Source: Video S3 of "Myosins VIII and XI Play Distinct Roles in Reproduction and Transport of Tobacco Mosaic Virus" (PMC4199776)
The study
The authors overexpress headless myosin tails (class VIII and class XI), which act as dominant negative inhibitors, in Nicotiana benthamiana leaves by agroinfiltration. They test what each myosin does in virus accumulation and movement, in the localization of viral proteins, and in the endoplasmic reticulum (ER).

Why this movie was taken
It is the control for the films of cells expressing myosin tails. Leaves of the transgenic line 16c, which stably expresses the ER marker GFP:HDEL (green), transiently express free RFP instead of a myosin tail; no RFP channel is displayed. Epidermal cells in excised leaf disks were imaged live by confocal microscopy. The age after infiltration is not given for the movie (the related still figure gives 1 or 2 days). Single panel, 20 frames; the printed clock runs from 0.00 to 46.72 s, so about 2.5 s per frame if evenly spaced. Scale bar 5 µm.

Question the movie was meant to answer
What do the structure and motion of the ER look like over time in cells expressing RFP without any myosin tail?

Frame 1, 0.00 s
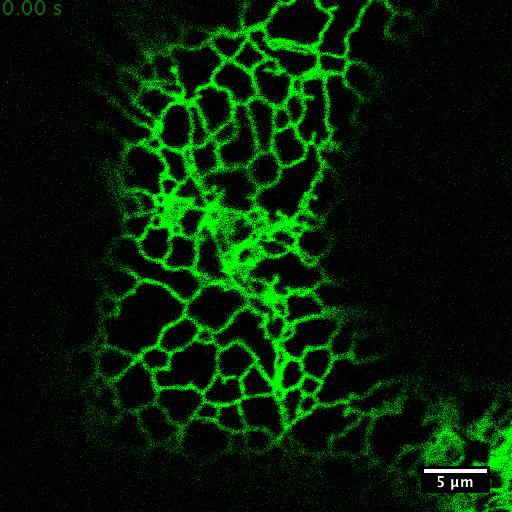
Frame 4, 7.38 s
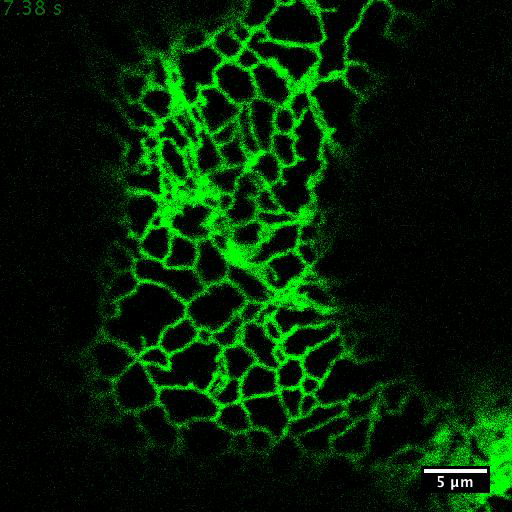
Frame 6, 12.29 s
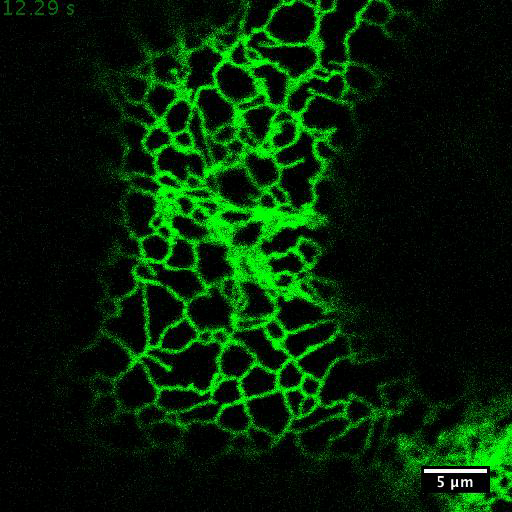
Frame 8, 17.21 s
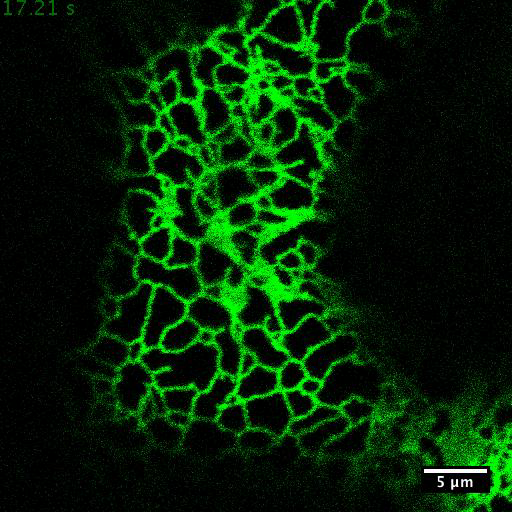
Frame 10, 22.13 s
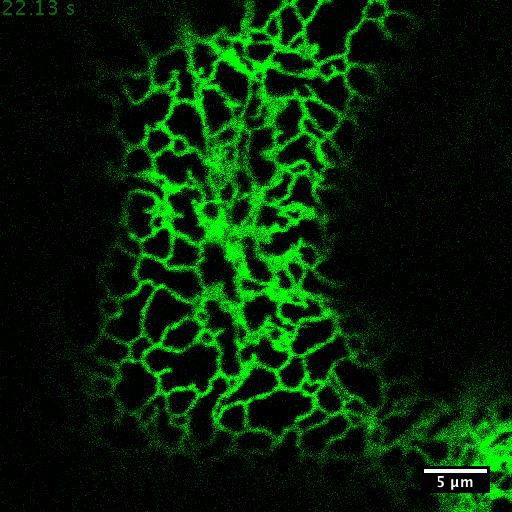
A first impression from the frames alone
A fixed crossroads: the same central spot holds lumen-rich ER in almost every frame while the strands leaving it change direction. Seen: from 0 to about 37 s, nearly every frame has dense ER or converging tubules within 1-2 µm of one point. The strands leaving it run obliquely (0-10 s), toward the quiet zone (14.75 s), the other way lengthwise (19.67-22.13 s), lengthwise again (24.59-27.05 s), obliquely (29.51 s), then as combs and fans (34-37 s). It opens into rounded meshes at 39-42 s, and a dense patch forms close by at 44.26 s. The notes treat these as separate streaming events and stress how transient they are. Inference: the place may be a standing junction of actin bundles, or a transvacuolar strand reaching the cortex, with traffic switching between its arms. Its loss after about 37 s would then be a rare event. A favoured focal height at the top of the lobe could also make one spot look dense.

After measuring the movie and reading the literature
Moving ER stays dense at one place
In one control leaf cell, moving endoplasmic reticulum is dense at one central spot in 16 of 20 frames of a 47-second film while its fine pattern is replaced, but two neighbouring spots are dense throughout, and slow chance dwelling and a focal plane that dips below the cell surface are not excluded.

What could not be tested comes first. The film has no actin channel or z-stack, and one frame per 2.5 s, so neither an actin junction, nor a transvacuolar strand, nor flow through the spot can be shown. Two added tests went against the claim: the arms leaving the spot are no different from those at 50 random mobile points, and chance dwelling is not excluded with long time blocks.

What is seen: in one cell, a central spot of ER is among the brightest 10% of the lobe in 16 of 20 frames. Its densest patch is within 2 µm of a fixed point in all of frames 7-17, but in only one of frames 1-6 and none of frames 18-20. The fixed place therefore holds for about 15-39 s. Two neighbours on the same oblique band, the star patch and a right-hand spot, are dense in 20 of 20 frames, so it is not unique.

Its distinguishing feature is turnover. Over 10 s the fine pattern is mostly kept at the star (0.54) and mostly lost at the spot (0.21). The myosin-tail films S1 and S2 have static dense spots only; S4, with normal motion, has only much smaller mobile ones, so 0 of 3 films repeat it.

Is it chance? Shifting blocks of up to 5 frames rarely matches it (p at or below 0.04), but blocks of 8-10 frames do (p 0.25-0.44; 0.08-0.20 in mobile pixels). The film is too short to decide. Is it focus? The midline is hazy, haziest at the spot when it disappears, and increasingly so; Fig. S1 shows hazy lobe centres too. Yet occupancy peaks at one part of the hazy column, so haze alone does not make the spot. The loss after 39 s is one event and gives no evidence of rarity.

My preferred account, about 45%, is a persistent ER node or standing streaming track, sampled partly below the cortex. Fig. 5A has one comparable node in a still, and Fig. S4 shows converging actin bundles in another cell; both are suggestive only.

The source paper uses the film only to say that ER motion is normal; Figs 4 and 10 add nothing on this point. PMC6395764 already describes ER moving over fixed nodes. What is left is one larger, longer-lasting example in one cell, a modest case of a known kind. An actin reporter with fast z-stacks and longer films of several cells would decide it.

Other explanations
1) Chance dwell of large, slowly changing streams (about 25%). For: p=0.25-0.44 with 8-10-frame blocks, 0.08-0.20 in mobile pixels only; site and window chosen after looking. Against: p at or below 0.04 for blocks up to 5 frames. Neither side is decisive in a 20-frame film. 2) Focal geometry along the midline (about 25% as main cause; likely a contributor). For: hazy midline, and Fig. S1B and S1C lobes with sharp edges and hazy centres. Against: haze forms a column, while occupancy peaks at one spot of it. A local high point of the cortex could still do this. 3) Transvacuolar strand landing (about 5%): haze and fan-like arms fit, nothing shows a vertical strand. 4) Loss after 39 s as a rare event: not supported. One loss in 47 s gives no rate, and the site is then haziest; the midline, bottom and top also lose sharpness. Against a focus shift: the left side gets slightly sharper and the outline hardly moves.

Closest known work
Nearest opened: PMC6395764 (passages). In GFP-HDEL tobacco cells certain nodes stay in place for much of a 10-s series, including where 'tubules or cisternae moved over a fixed node', and boluses of ER pass along strands. Same: a fixed place with moving ER. Left as new: only a larger spot lasting about 25-40 s in one cell. PMC7094074 (opened at passages): ER remodels around fixed nodes, and dense ER streams are hard for persistency analysis. PMC4033215 (opened at passages): persistency mapping with myosin tails and anchor sites. PMC5441911 (opened at passages): NET3B links ER and actin; no standing junction in those passages. Listing only, not opened: PMC5100027, SYT1 and VAP27 contact sites; PMC3953408, actin bundles for organelle turnaround.

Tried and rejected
Stage drift (about 2 px) and saturation (low outside frames 13-14) as causes. A unique fixed point: 2 other spots are more persistent. Special switching arms: no different from 50 random mobile points. My earlier reading that short-block nulls give modest significance: weakened by 6-10-frame blocks. Haze alone: gives a column, not a spot. A lateral or outline-changing focus shift as full cause of the loss. Positive control: the texture measure calls S1 and S2 static and S4 moving.

